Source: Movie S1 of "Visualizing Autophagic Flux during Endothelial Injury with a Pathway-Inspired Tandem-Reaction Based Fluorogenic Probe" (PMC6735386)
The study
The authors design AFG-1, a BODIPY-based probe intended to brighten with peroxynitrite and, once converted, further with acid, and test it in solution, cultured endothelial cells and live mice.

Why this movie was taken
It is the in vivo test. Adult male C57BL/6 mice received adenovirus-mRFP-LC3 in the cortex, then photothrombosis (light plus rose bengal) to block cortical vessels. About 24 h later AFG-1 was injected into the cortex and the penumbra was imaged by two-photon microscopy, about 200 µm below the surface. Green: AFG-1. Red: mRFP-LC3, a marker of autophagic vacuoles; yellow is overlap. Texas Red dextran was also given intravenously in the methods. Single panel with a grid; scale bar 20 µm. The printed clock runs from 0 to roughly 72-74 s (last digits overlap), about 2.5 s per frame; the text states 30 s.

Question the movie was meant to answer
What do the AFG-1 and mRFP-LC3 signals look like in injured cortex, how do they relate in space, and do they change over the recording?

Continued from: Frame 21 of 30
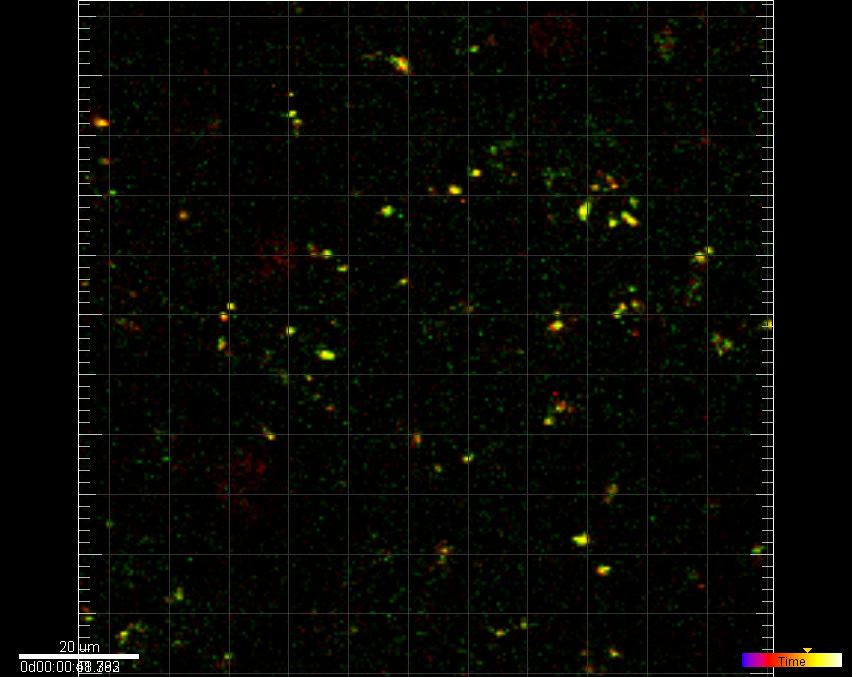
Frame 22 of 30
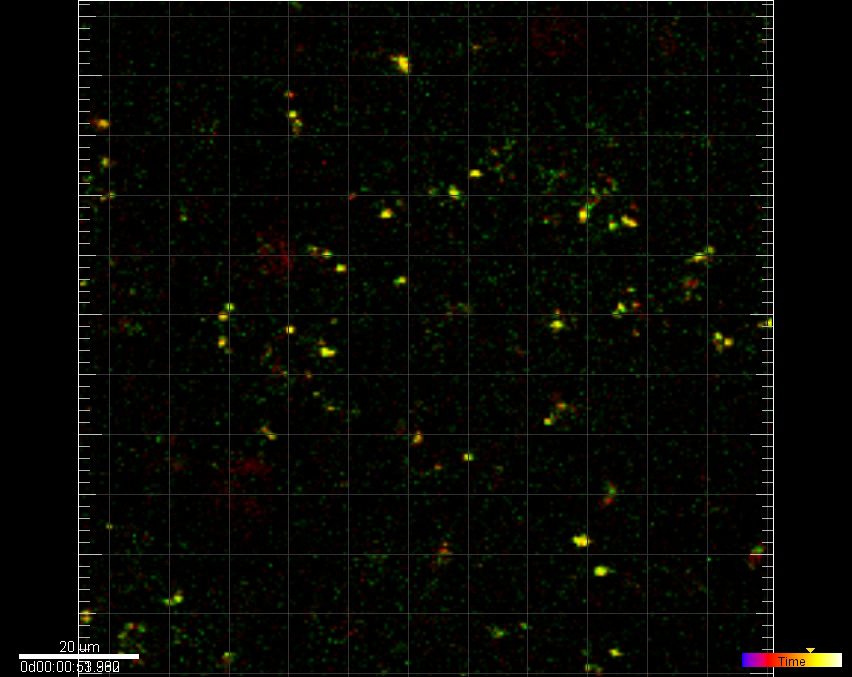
The autophagic vacuoles keep their standing balance over this 2.5-second step, with no clear run, fusion or loss. The vacuole near the lower edge that had dimmed regains much of both signals, so it neither ruptured nor lost its acid for good. The ring-like group near the far edge resolves into two or three bright double-labelled puncta in the same place. This suggests that the ring was a few vacuoles side by side, seen partly out of focus, and not one large hollow autophagosome.

Two bright vacuoles about 11 µm apart trade balance: one moves from AFG-1-rich toward mRFP-LC3 while the other gains AFG-1. A spreading peroxynitrite burst or shared acidification should push both the same way, so flicker remains the simpler reading.

In the brightest group, the rod keeps its length and still does not round up. Its large neighbour narrows while weak AFG-1 signal links it to the dimmer cluster above. A lysosomal tubule could look like this, but the link is close to background and earlier extensions did not hold. The diffuse mRFP-channel patches stay put, still unidentified.

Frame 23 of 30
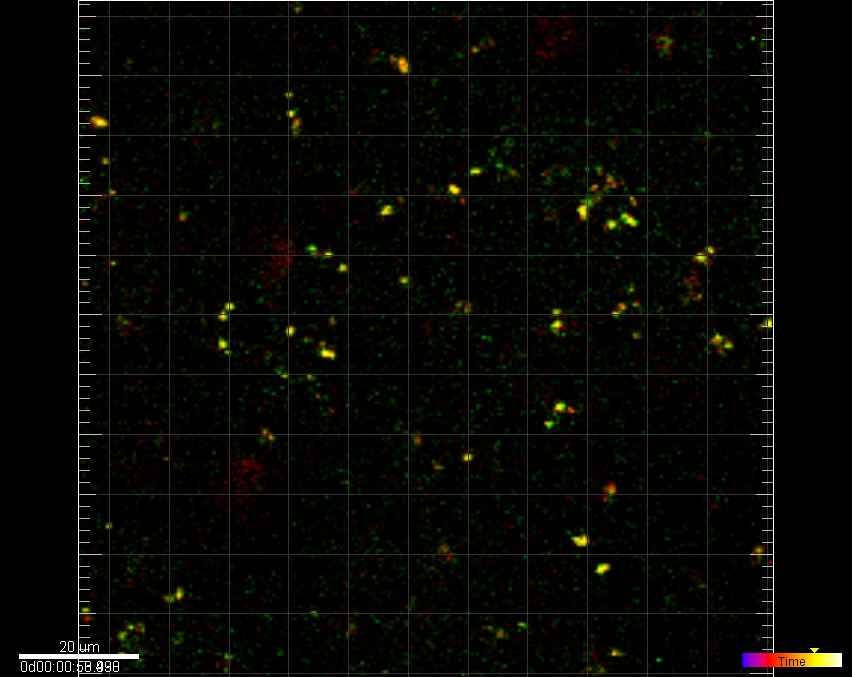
The autophagic vacuoles keep their standing balance over this 2.5-second step, with no clear run, fusion or loss. In one small cluster, two vacuoles about 3 µm apart both shift toward AFG-1. A local peroxynitrite burst or shared acidification could push close neighbours together like this. However, the upper vacuole seems to gain mRFP-LC3 as well, and a third beside it stays mRFP-LC3-rich. Acid should not brighten mRFP, so movement into better focus is likelier unless the AFG-1 gain lasts.

The vacuole near the upper edge again loses AFG-1 while keeping mRFP-LC3. Proton leak predicts this, but its earlier dip recovered, so one more frame of it is weak evidence.

In the brightest group, the faint link from the large vacuole persists, but the cluster it reaches now looks richer in mRFP-LC3. A tubule remains possible, as do dim vacuoles lying in a line. The rod still does not round up.

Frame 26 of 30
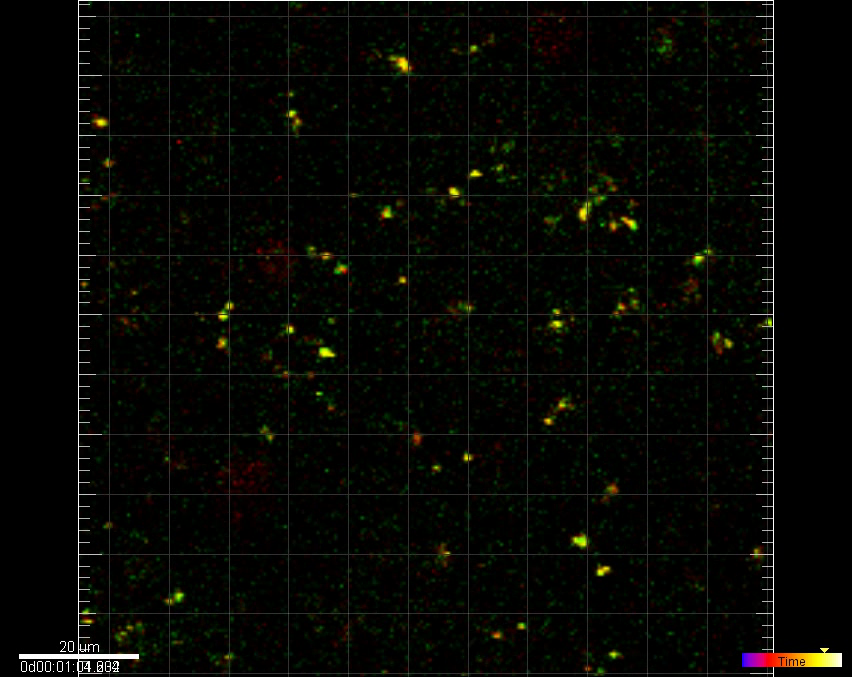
The autophagic vacuoles keep their standing balance over these 7 seconds or so, and both changes left open in the last note reverse. In the small cluster, the lower vacuole's AFG-1 gain disappears within one frame, returns in the next, then gives way to more mRFP-LC3. A peroxynitrite burst should leave converted probe behind, so this is flicker. A brief AFG-1 bridge between the two vacuoles also breaks up, so it gives no evidence of fusion.

The vacuole near the upper edge stays mRFP-LC3-rich for about three frames before AFG-1 returns. That is long enough that a transient proton leak and re-acidification cannot be excluded, but no neighbours follow it, and slow focus drift could do the same.

In the brightest group, the faint link from the large vacuole persists in place. This modestly strengthens the case for a real structure, whether a tubule or dim vacuoles in a line, although its label balance still fluctuates. The rod still does not round up.

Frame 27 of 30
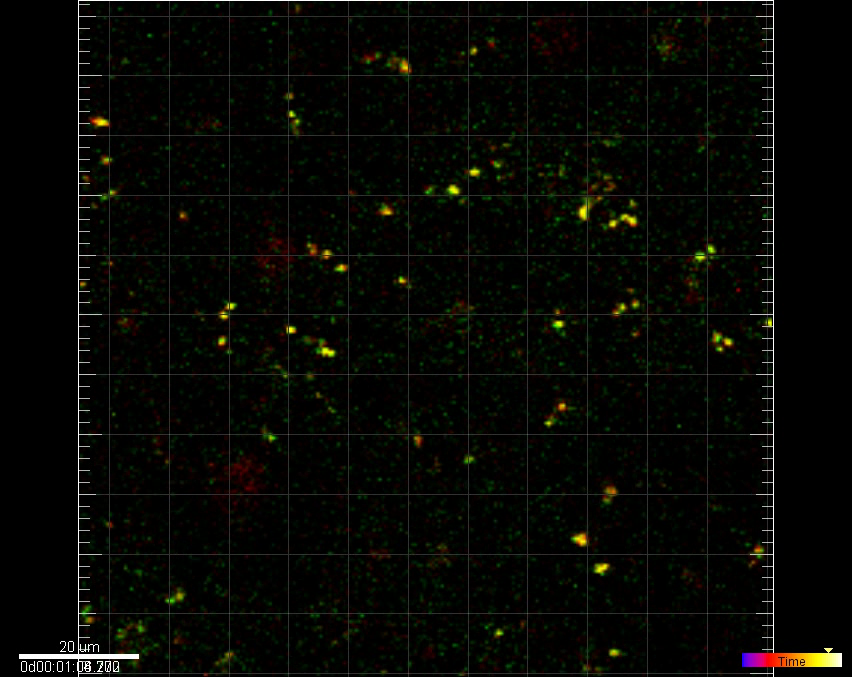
The autophagic vacuoles keep their standing balance over this 2.5-second step, with no clear run, fusion or lasting loss. Several vacuoles tilt toward mRFP-LC3 at once, among them the uppermost of the row beside a diffuse patch and one of the bright pair low in the field. A shared proton leak would dim AFG-1 while sparing mRFP like this, but the low vacuole's partner, about 6 µm away, keeps its balance, and a few others shift toward AFG-1. Flicker therefore remains likelier. The upper-edge vacuole dims by more than a third in both channels; because acid-tolerant mRFP falls too, this looks like movement out of focus and not another leak.

In the brightest group, the link from the large vacuole remains as a short stub, now carrying mRFP-LC3, and the cluster above looks like an mRFP-LC3-rich arc. Its label balance has changed from frame to frame, so this does not decide between a tubule and dim vacuoles in a line. The rod looks bent and lobed, as touching vacuoles might, but one frame cannot exclude a single elongated vacuole.

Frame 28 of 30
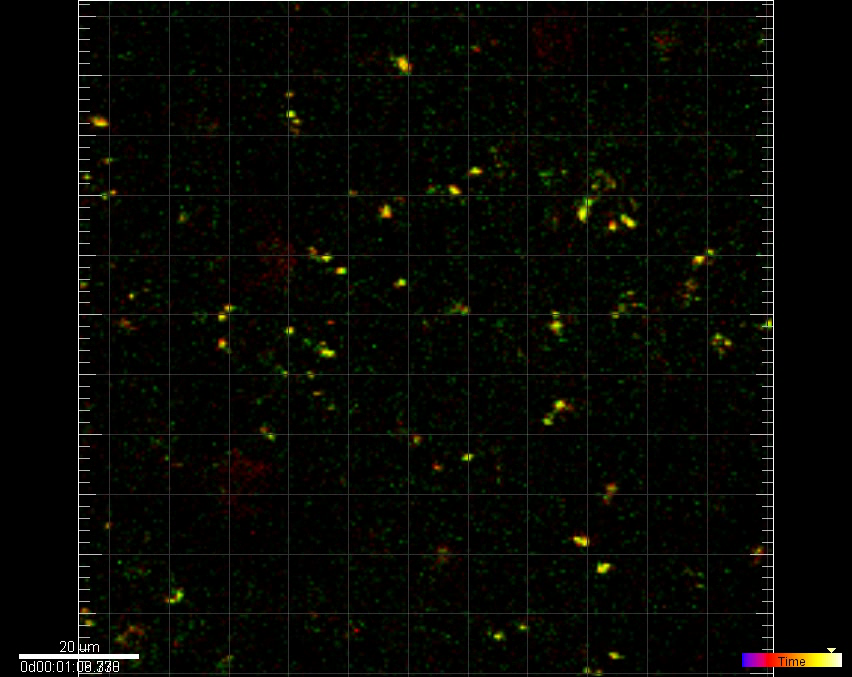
The autophagic vacuoles keep their standing balance over this 2.5-second step, and the shared tilt toward mRFP-LC3 does not hold. The upper member of a close pair near mid-field gains AFG-1 strongly. In the row beside a diffuse patch, the middle vacuole's balance also moves toward AFG-1, but only because its mRFP-LC3 falls while AFG-1 stays level, which acidification would not do. A pair higher up, toward the far edge, shifts the other way, so no common proton leak or peroxynitrite burst is evident.

Two clusters of about three vacuoles, roughly 17 µm apart, dim in both channels but keep faint remnants. Because acid-tolerant mRFP fades with AFG-1, movement out of focus is likelier than loss.

In the brightest group, the stub on the large vacuole and the arc above both carry the two labels, so the stub could still be a tubule or a small LC3-positive vacuole alongside. The rod looks straight and compact again, which leaves open whether it is one vacuole or two touching.

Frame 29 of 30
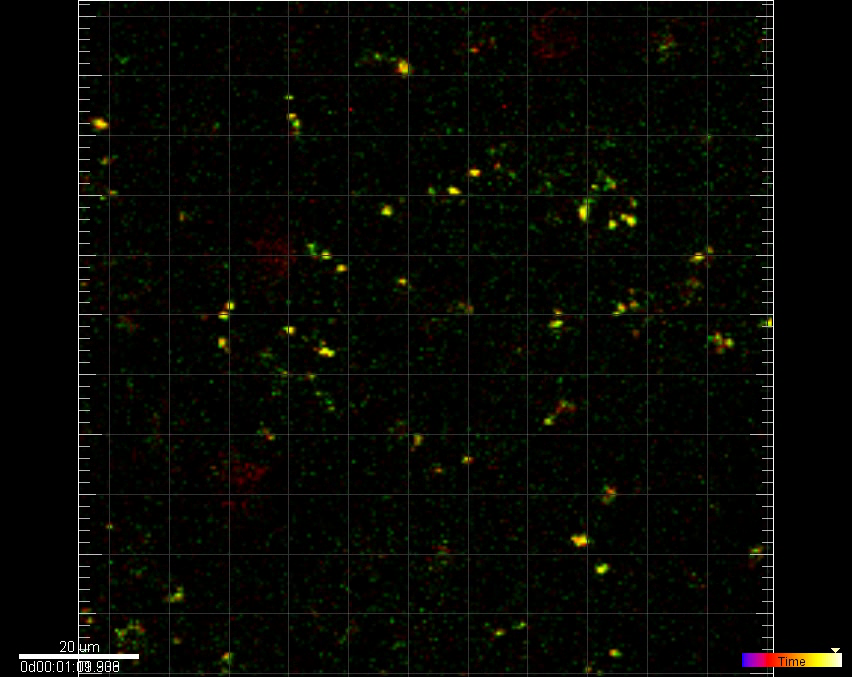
The autophagic vacuoles keep their standing balance over this 2.5-second step, with no clear run or fusion. The sharpest change is in one close pair: the upper vacuole loses most of its AFG-1 and is left dim and mRFP-LC3-rich, while its partner about 3 µm away barely changes. Proton leak from a single lysosome would look like this, but mRFP also seems to fall, so movement partly out of focus is likelier unless the AFG-1 loss persists.

Elsewhere, neighbours swap in opposite directions. Two vacuoles about 12 µm apart trade balance, and in the row beside a diffuse patch the uppermost vacuole becomes AFG-1-rich while the outer one tilts toward mRFP-LC3. This again argues against a shared pH change or peroxynitrite burst.

In the brightest group, the large vacuole's stub fades and the arc above breaks into AFG-1-rich spots, so the tubule idea gains nothing. The diffuse mRFP-channel patches remain unidentified.

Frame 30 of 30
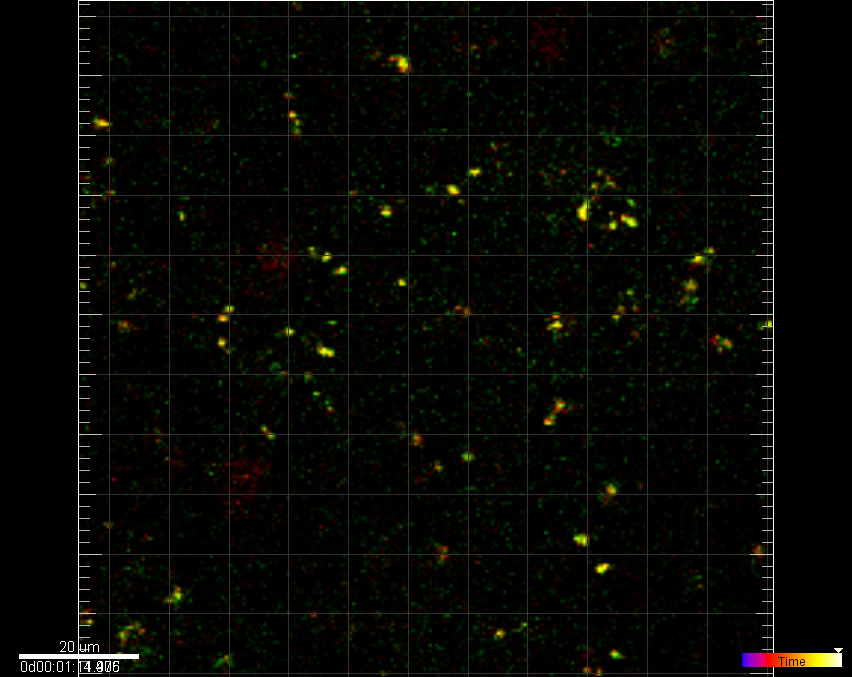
The autophagic vacuoles end the recording at nearly the same standing balance. The close pair fails its proton-leak test: the upper vacuole regains AFG-1 within 2.5 seconds and brightens, while its partner about 3 µm away now tilts toward mRFP-LC3. Opposite reversals this fast fit flicker or focus shift better than pH. A cluster near the far edge brightens in both channels, as vacuoles returning to focus would. In the brightest group, the large vacuole holds its place while the arc above regains mRFP-LC3, leaving the tubule question open.

Over a little more than a minute, most bright puncta carry both signals and stay put. Two neighbours at one field edge are the exceptions: one vacuole ends about 1 µm further inward, and a punctum 6–7 µm from it, barely visible at first, remains sharp and double-labelled. Short-range transport and maturation could do this, as could local focus drift. The rest fits converted AFG-1 residing in or beside LC3-positive vacuoles in injured cortex, but lipofuscin and bleed-through remain possible. The movie shows neither autophagic flux, which usually unfolds over longer times, nor that these cells are endothelial. Attributing the signal to injury needs the uninjured control.

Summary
In ischemic penumbra, cells enclose damaged material in LC3-coated autophagosomes, which normally fuse with lysosomes and acidify. AFG-1 is designed to convert with peroxynitrite and brighten in acid, while acid-tolerant mRFP-LC3 can mark vacuoles before and after fusion. At 0 s the cortex already holds dozens of puncta, roughly 1–3 µm across, singly, in pairs and in clusters, most bright ones carrying both signals. At about 20, 45 and 63 s nearly the same arrangement persists, and it ends that way at 72–74 s. Individual vacuoles shift between AFG-1-rich and mRFP-LC3-rich, or dim and return within seconds. These balance shifts are unrelated between neighbours and from one frame to the next, as detection noise would be. Vacuoles at the same scan level jitter together by fractions of a micrometre, as pulsing tissue would. Two neighbours at one field edge do change lastingly: from about 20 s one vacuole creeps inward by roughly 1 µm, while a faint spot 6–7 µm away sharpens into a double-labelled punctum. No fusion, division or lasting loss of a bright vacuole is clear. The system is mainly a standing population, sampled too briefly to show autophagic flux.

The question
Partly. Both signals are punctate and largely coincide. Across 88 puncta, average AFG-1 and mRFP-LC3 brightness rise and fall together (correlation 0.97, with some display saturation), and three quarters have nearly equal signals. At this resolution, AFG-1 lies in or beside mRFP-LC3-positive structures. Averaged over these puncta, neither the two signals nor their balance changes appreciably over 72–74 s; the exceptions are local (compare frames 1–5 with 20–30 at the edge). Movie S2, the uninjured control, shows diffuse haze in both channels and almost none of these bright puncta, so their presence accompanies the injury in this one comparison. Its field is larger and its background brighter, and display settings may differ, so the contrast is qualitative. The movies do not show that peroxynitrite or acid produced the AFG-1 signal, or that the cells are endothelial.

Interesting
The two labels keep an almost fixed ratio from punctum to punctum, although young, non-acidic autophagosomes should carry mRFP-LC3 with little AFG-1. Stalled autolysosomes could explain this, but so could one broad-spectrum fluorophore. In other work, autofluorescent lysosomes occur in neurons, glia and endothelium of mice from 3 months of age (PMC10067636). The diffuse mRFP-channel patches give no detectable AFG-channel signal, which argues against strong bleed-through from mRFP, at least at their brightness, but not against the reverse. A weak cluster near the brightest group stays AFG-1-leaning throughout and could be acidic compartments poor in LC3. Confidence is high in the overlap, low in its cause. Single-label and unlabelled injured controls, spectral imaging and bafilomycin would test this.

The edge punctum gains mRFP-LC3 first, over about 20–37 s, and AFG-1 only from about 40–45 s, the order expected of autophagosome maturation. It is one dim object, and maturation usually takes minutes; movement into focus is at least as likely. Its neighbour's creep runs in a different direction and nearby weaker puncta stay put, so simple drift of the whole area does not explain both. Confidence is high in the changes, low in maturation or transport. Faster z-stacks with a structural marker, before and after microtubule disruption, would test this.

Three diffuse mRFP-channel patches, about 7–9 µm wide, persist from frame 1 to 30. They could be nuclei or cell bodies with diffuse LC3, or dextran-filled vessels. Confidence is high in persistence, low in identity. Nuclear and vessel stains, or omitting dextran, would distinguish them.

